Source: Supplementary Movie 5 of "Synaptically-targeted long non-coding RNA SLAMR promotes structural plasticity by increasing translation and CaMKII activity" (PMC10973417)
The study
The authors investigate SLAMR, a long non-coding RNA of hippocampal neurons, and where it goes and what it does in dendrites, spines and memory.

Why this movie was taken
It follows tagged SLAMR in cultured rat hippocampal neurons (DIV19) after one spine was stimulated by two-photon glutamate uncaging (30 pulses). SLAMR carries MS2 hairpins bound by fluorescent MS2 coat protein (MCP), so tagged RNA shows as granules. The movie legend says MCP-RFP; the main text pairs MCP with the red volume marker RCaMP1.07, so the tag colour is unsure. The display is grey with dark signal on a light ground. Two dendrites are stacked: top, labelled Unresponsive; bottom, labelled Responsive. A spine counted as responsive if its volume grew at least 10% after stimulation. The stimulated spine is in the middle; the red arrowhead presumably marks it. Filmed 3 min after stimulation; playback 30x real time; each dendrite 50 µm long. No clock or scale bar is visible; the frame interval is not stated for this movie.

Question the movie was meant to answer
How do the SLAMR granules behave in the dendrite around a stimulated spine, and does this differ between the two dendrites?

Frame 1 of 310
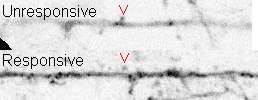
These are two dendrites from cultured hippocampal neurons, each a shaft bearing spines, the small protrusions that receive excitatory synapses. SLAMR is a long non-coding RNA, visible here because MCP binds its MS2 hairpins; many bound copies make a dark granule, while unbound MCP probably adds to the paler fill of the shaft. In other work on dendritic RNAs, kinesin and dynein haul such granules along microtubules in both directions, with pauses, and synaptic activity can favour docking nearby. Uncaged glutamate normally drives calcium entry through NMDA receptors and actin-based spine growth. The experiment asks whether a spine that grew changes the granule traffic beneath it, compared with one that did not.

At the start, the unresponsive dendrite holds few concentrations of SLAMR signal: one at the base of the short protrusion under the arrowhead, another farther along a pale shaft. The responsive dendrite is studded with granules, with a large cluster well beyond the marked site and others just past it, near the root of a process leaving the opposite side. Its marked spine is barely visible. This unequal load could reflect expression or labelling rather than stimulation, and one frame cannot show which granules are moving or docked.

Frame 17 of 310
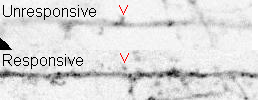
Most of the SLAMR in both dendrites is holding position, as expected if many granules are anchored or paused between motor-driven runs. In the unresponsive dendrite, the concentrations at the base of the marked spine and farther along the shaft stay put. In the responsive one, the large cluster and the granules along the opposite process keep their places, while the smaller patches between them change shape too much from frame to frame to follow as individual granules.

The exception is the responsive dendrite's marked spine: its head darkens soon after the start, stays dark for several frames, then fades back to a faint spot. SLAMR may have briefly entered the head, or the head may have moved into focus. If the channel also carries RCaMP, a calcium transient would look similar. No granule is seen crossing from the shaft, so this is not yet evidence of recruitment, and the brief signal leaves no lasting accumulation.

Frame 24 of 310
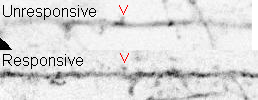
Neither dendrite shows net redistribution of SLAMR over these few frames. In the unresponsive dendrite, the SLAMR concentrations at the base of the marked spine and farther along the shaft keep their positions, so both have now outlasted many frames. That persistence fits granules held in place, perhaps by actin or other local anchors, better than granules caught mid-run on microtubules, though several granules exchanging within one unresolved patch would look the same.

In the responsive dendrite, the large cluster and the SLAMR in the opposite process also stay put. The marked spine keeps only a faint spot, so its earlier darkening has not returned, and the shaft just beneath it remains paler than the granule-rich stretch beyond. The patches along this shaft blur and sharpen without a consistent direction, which slight focus changes could explain. So far, the spine classed as responsive shows no visible build-up of SLAMR at its base.

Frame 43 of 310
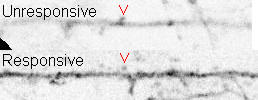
The SLAMR at the base of the unresponsive dendrite's marked spine is not completely fixed. Early in this interval its densest part lies in the shaft just to one side of the spine. By the end that part has weakened, and the signal sits closer to the spine neck, while the spine itself stands out more clearly. This could be a granule shuffling a fraction of a micrometre within its docking site, or a slight tilt of the spine into focus. The whole dendrite, including the other stationary concentration, has paled by the last frame, so focus or bleaching probably contributes, and I would not call this entry into the spine.

In the responsive dendrite, the large cluster persists with only internal flicker, perhaps several granules jostling without leaving. The marked spine stays faint and its base gains no SLAMR. Neither dendrite shows a sustained directed run, so local confinement still describes the resolvable granules better than long-range transport.

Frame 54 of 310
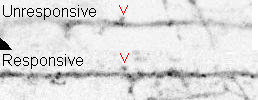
The resolvable SLAMR concentrations stay confined in both dendrites. The 3 minutes in the legend is the delay after stimulation, not the length of filming, so the frame interval is unknown; if the file plays at 30 frames per second, 30x playback means about 1 s per frame and this interval lasts about 11 seconds. In other work, dendritic β-actin granules average about 1 µm/s during a motor-driven run (PMC10946522), so an active one could then have crossed several micrometres. Neither the far concentration in the unresponsive dendrite nor the large cluster in the responsive one does so, which favours anchoring or a long pause.

At the unresponsive dendrite's marked spine, the densest SLAMR signal again lies in the shaft beside the neck, so the earlier shift toward the spine was not lasting; local jitter or focus explains it better than entry.

The responsive dendrite's marked spine darkens slightly, fades and returns as a small spot, no more than flicker. SLAMR at the nearby root of the opposite process persists, but no granule visibly travels from there to the spine's base.

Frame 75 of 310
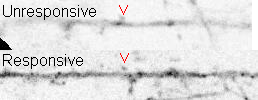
SLAMR remains locally held in both dendrites, now through roughly another 20 seconds if frames are 1 s apart. In the unresponsive dendrite, the concentrations beside the marked spine's neck and farther along the shaft keep their spacing, while the whole dendrite pales by the end, more consistent with focus or bleaching than with granules leaving.

In the responsive dendrite, the large cluster also keeps its place. A patch in the shaft just beyond the marked spine becomes more compact, weakens, and is distinct again at the end. Granules within it may be bunching and separating, but none can be followed arriving from either side, so I would not call this capture. The spine itself carries only a flickering faint spot. Far from it, SLAMR at a small side protrusion darkens briefly, then fades, showing that such fluctuations are not confined to the stimulated site. So far, spine responsiveness has no clear counterpart in local granule movement.

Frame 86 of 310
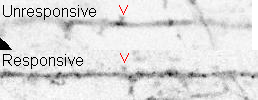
SLAMR stays confined in both dendrites, with no directed run toward or away from either marked spine. In the unresponsive dendrite, the concentrations beside the spine neck and farther along the shaft keep their spacing. The shaft looks somewhat darker and sharper by the end. Bleached tag would not recover this way, so focus now explains the earlier paling better than bleaching.

In the responsive dendrite, the large cluster stays in place while its densest core spreads and tightens again. Several granules jostling within a shared docking site could do this, but noise in unresolved signal would look similar. The patch just beyond the marked spine has loosened from the compact form it had at the start, so that bunching was not stable capture. The marked spine is barely detectable and its base gains no SLAMR. Retention is common to both dendrites, so by itself it cannot be credited to spine growth.

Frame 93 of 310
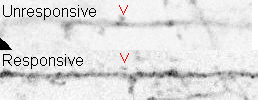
The resolvable SLAMR concentrations near both marked spines hold their places over these few frames, roughly 7 seconds if frames are 1 s apart. In the unresponsive dendrite, the concentration beside the marked spine's neck weakens, but so do the shaft and the concentration farther along, and both concentrations keep their positions. A granule leaving the spine base should not dim its distant neighbour, so this is probably another small focus change. The spine stays visible while the shaft pales, as it did earlier, which fits a spine and shaft lying at slightly different depths rather than SLAMR passing from one to the other.

In the responsive dendrite, the large cluster again spreads and tightens in place. About 18 µm beyond the marked spine, a faint granule in the shaft probably creeps about 1 µm farther away, at roughly 0.1 µm per frame, so not every granule is fixed. The marked spine shows only a faint, intermittent spot, and the shaft beneath it stays pale despite the granule-rich stretch just beyond. That nearby SLAMR is probably still docked or paused, since no granule can be followed closing the short gap to the stimulated spine.

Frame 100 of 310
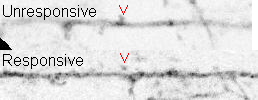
SLAMR shifts its balance within the process opposite the responsive dendrite's marked spine. At the start, a dense patch lies some 2-3 µm down the process; by the end, that stretch has paled and the strongest signal sits in a compact granule at the root, about 1 µm in from the shaft. A granule hauled inward by a motor could cover this distance in the roughly 7 seconds elapsed, if frames are 1 s apart. However, the root granule is already present at the start and darkens while the outer patch is still visible, and no granule can be followed between them, so separate granules fluctuating or a tilt in focus are likelier.

The marked spine's spot is a little more regular but stays faint, so the root's gain is not delivery into the spine. The large cluster holds its place. In the unresponsive dendrite, SLAMR beside the spine neck darkens again without moving, while the far concentration stays put, so its earlier weakening was not departure.

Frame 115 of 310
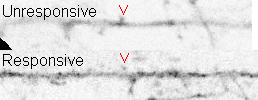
SLAMR at the root of the process opposite the responsive dendrite's marked spine holds as a compact granule about 1 µm in from the shaft throughout. The stretch a couple of micrometres farther down flickers, stays mostly pale, and starts to recover only at the end, without the root granule weakening. That argues against one granule passing between the two: separate granules fluctuating in place, or a slight tilt in focus, explain the changes more simply.

The marked spine's spot fades to near-invisibility and recovers only faintly, and the shaft beneath it stays pale, so SLAMR still does not build up there. The large cluster remains in place, with its core spreading and tightening as before.

In the unresponsive dendrite, SLAMR beside the spine neck and farther along the shaft pales together at the end without changing position, again suggesting focus. Over roughly 15 seconds, if frames are 1 s apart, neither dendrite shows a granule making a traceable run.

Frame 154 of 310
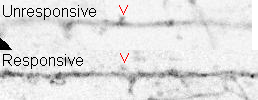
SLAMR near the spines remains docked or paused, and a compact granule near the far end of the responsive dendrite's visible segment stands out more strongly. It lies about 25 µm beyond the marked spine, with a neighbour about 2 µm closer; both have held these sites since the first frame, so this is darkening, not arrival. Refocusing, or more SLAMR gathering at the site, could raise the contrast. Holding the same two sites for this long, shifting only by a fraction of a micrometre, fits docking with local jitter.

The large cluster keeps its place but its dense core loosens, falling from nearly twice the shaft's typical signal to about 1.6 times. Bleaching of shaft and core alike would not change that ratio, so granules may be spreading within the site, or the core may be leaving focus.

At the responsive marked spine, SLAMR still does not build up. The patch just beyond it forms a dense point briefly and loses it, and the granule at the root of the opposite process pales by the end. Both concentrations in the unresponsive dendrite stay, with no granule running between them.

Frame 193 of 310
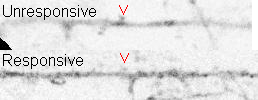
SLAMR is still held locally, and the compact granule near the end of the responsive dendrite behaves as though docked. It keeps its position through roughly another 40 seconds, if frames are 1 s apart, although it is weaker at the end. Its neighbour about 2 µm closer to the marked spine fluctuates in contrast and is distinct in the last frame. Neither leaves its place, so the two are separate granules or clusters rather than one moving inward. On the other side of the spine, SLAMR in the shaft beside a small looped protrusion loosens from a dense patch and partly re-forms before spreading again, probably granules jostling within one site.

The responsive spine remains barely visible and its base stays pale, so SLAMR does not accumulate there. In the unresponsive dendrite, the far concentration ends as a short streak along the shaft. Granules may have separated slightly there, or focus may have changed, but SLAMR beside the spine neck stays put.

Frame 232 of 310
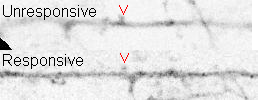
SLAMR keeps fluctuating within fixed sites, with no long run between them over roughly 40 seconds, if frames are 1 s apart. In the unresponsive dendrite, the far concentration is compact again by the end, so its earlier streak was probably focus or brief jostling rather than granules parting for good. The marked spine darkens midway and then eases back while SLAMR stays beside its neck, so nothing suggests lasting entry.

In the responsive dendrite, the clearest change is about 13 µm from the marked spine: signal in the looped protrusion gathers into a dense spot, then spreads back around the loop. Granules may have bunched there briefly, or the loop may have tilted through focus. On the opposite side of the spine, about 17 µm away, a faint granule probably creeps under 1 µm toward it, too little to distinguish transport from jitter. The granule near the dendrite's far end still holds its place, strengthening the case for docking, while its neighbour fades again. The marked spine ends with a faint spot over a pale base, still short of recruitment.

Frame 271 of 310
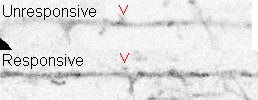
A SLAMR granule now makes a sustained run along the responsive dendrite toward its marked spine. It enters the visible segment around frame 254, on the looped-protrusion side about 24 µm from the spine, and advances as a compact dark spot through a shaft whose other granules stay put. It covers about 7.5 µm in 15 frames, at a nearly steady 0.46 µm per frame, then becomes hard to see some 16 µm short of the spine. If frames are 1 s apart this is about 0.5 µm/s, within the range of motor-driven RNA transport; β-actin granules average about 1 µm/s in runs (PMC10946522). Steady one-way travel past stationary neighbours implies a motor on microtubules rather than diffusion or focus, but whether kinesin or dynein is unknown without knowing where the cell body lies. The spine may or may not be its destination.

Elsewhere, SLAMR still regroups in place. A patch about 15 µm beyond the spine flickers dense for single frames. The granule near the far end shifts slightly toward its neighbour and blends into a broader patch. The marked spine gains nothing over its pale base.

In the unresponsive dendrite, no granule runs. The marked spine fades by the end while a small protrusion on the opposite side sharpens, more like a focus tilt than transfer.

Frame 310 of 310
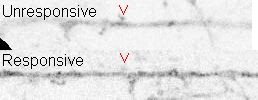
SLAMR transport toward the responsive spine resumes. After the first run, a spot waits about 15 µm from the spine, beside the looped protrusion, from about frame 275 to 288; it is probably the same granule, paused. It then runs again past the stationary sites about 13 and 9 µm from the spine, covering about 10 µm in 12 frames at 0.86 µm per frame, nearly twice its earlier speed. It halts by frame 302 about 4.5 µm short of the spine, and a faint spot persists there to the last frame. Run, pause and faster run fit motor-driven transport with temporary docking, and the halt may be another pause. So a granule approaches the stimulated spine but is not seen to reach its base or enter it: the spine fades to near-invisibility over a pale shaft.

The other granules stay in place. In the unresponsive dendrite, nothing comparable runs. The marked spine reappears as a small spot above its neck while shaft SLAMR beside it stays put, repeating the earlier focus-like behaviour.

The two dendrites therefore differ by one travelling granule, in the direction expected for recruitment. Without frames from before stimulation, and with one dendrite per class and far fewer granules in the unresponsive one, this cannot show that spine growth attracted it.

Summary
SLAMR is a long non-coding RNA seen here as granules of MCP bound to its MS2 hairpins. In other work, kinesin and dynein carry dendritic RNA granules along microtubules in runs separated by rests (PMC10946522). Most SLAMR here was confined: the unresponsive dendrite kept it beside the marked spine's neck and at a shaft site about 9 µm away throughout, and the more heavily loaded responsive dendrite kept most granules in place, including two near its far end present from the first frame. The exception came late. Around frame 254 a granule entered the responsive dendrite's visible segment about 24 µm from the marked spine and ran about 7.5 µm toward it by frame 270 (0.46 µm per frame). A spot, probably the same granule, paused about 15 µm away until frame 288, then ran another 10 µm by frame 301 (0.86 µm per frame) and stopped about 4.5 µm short of the spine. The frame interval is not stated, and 3 minutes is the delay after stimulation; if frames are 1 s apart, these are about 0.5 and 0.9 µm/s. Shaft signal fell about 40% in the responsive dendrite and 25% in the unresponsive one, so bleaching contributes, with shared focus-like swings.

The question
The movie answers this partly. The responsive dendrite shows one granule travelling toward the stimulated spine in two runs with a pause (frames 254-310); the unresponsive dendrite shows no comparable run. This fits the authors' legend, which reports movement toward the responsive spine and none in the other dendrite. The granule was not seen to reach the spine base: the shaft there stayed pale, and brief spots in the spine (before frame 17, again around frames 45-56) left no accumulation. The run began far away and late in the movie, so the spine as its target is an inference. Without pre-stimulation frames or more dendrites, and with fewer granules in the unresponsive dendrite from the start, a response-dependent difference is suggested, not established. In another movie of this study, MCP alone shows a diffuse shaft without comparable fast runs, whereas SLAMR granules make many, so such runs report tagged RNA rather than free coat protein.

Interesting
First, the granule paused beside a looped protrusion and resumed at nearly twice the speed. It may have docked briefly and engaged different or more motors. Confidence is high for the runs and moderate that the paused spot is the same granule. Track granules before and after uncaging in many dendrites, score direction relative to the spine, and repeat with KIF5C depleted.

Second, in other work chemical LTP stops RNA granules and gathers them beneath spines within about 15 minutes (PMC10914971). The halt 4.5 µm short of the spine could be an early step in such capture or an ordinary pause. Confidence is low. Film for longer, at finer resolution, with a separate spine marker.

Third, the responsive dendrite's large cluster loses its dense core between about frames 116 and 155, dropping from nearly 2 to about 1.6 times the shaft's typical signal. Uniform bleaching would not change that ratio, so granules may be dispersing, though focus could contribute. Confidence is moderate for the loosening and low for its cause. Z-stacks with unstimulated dendrites would help.

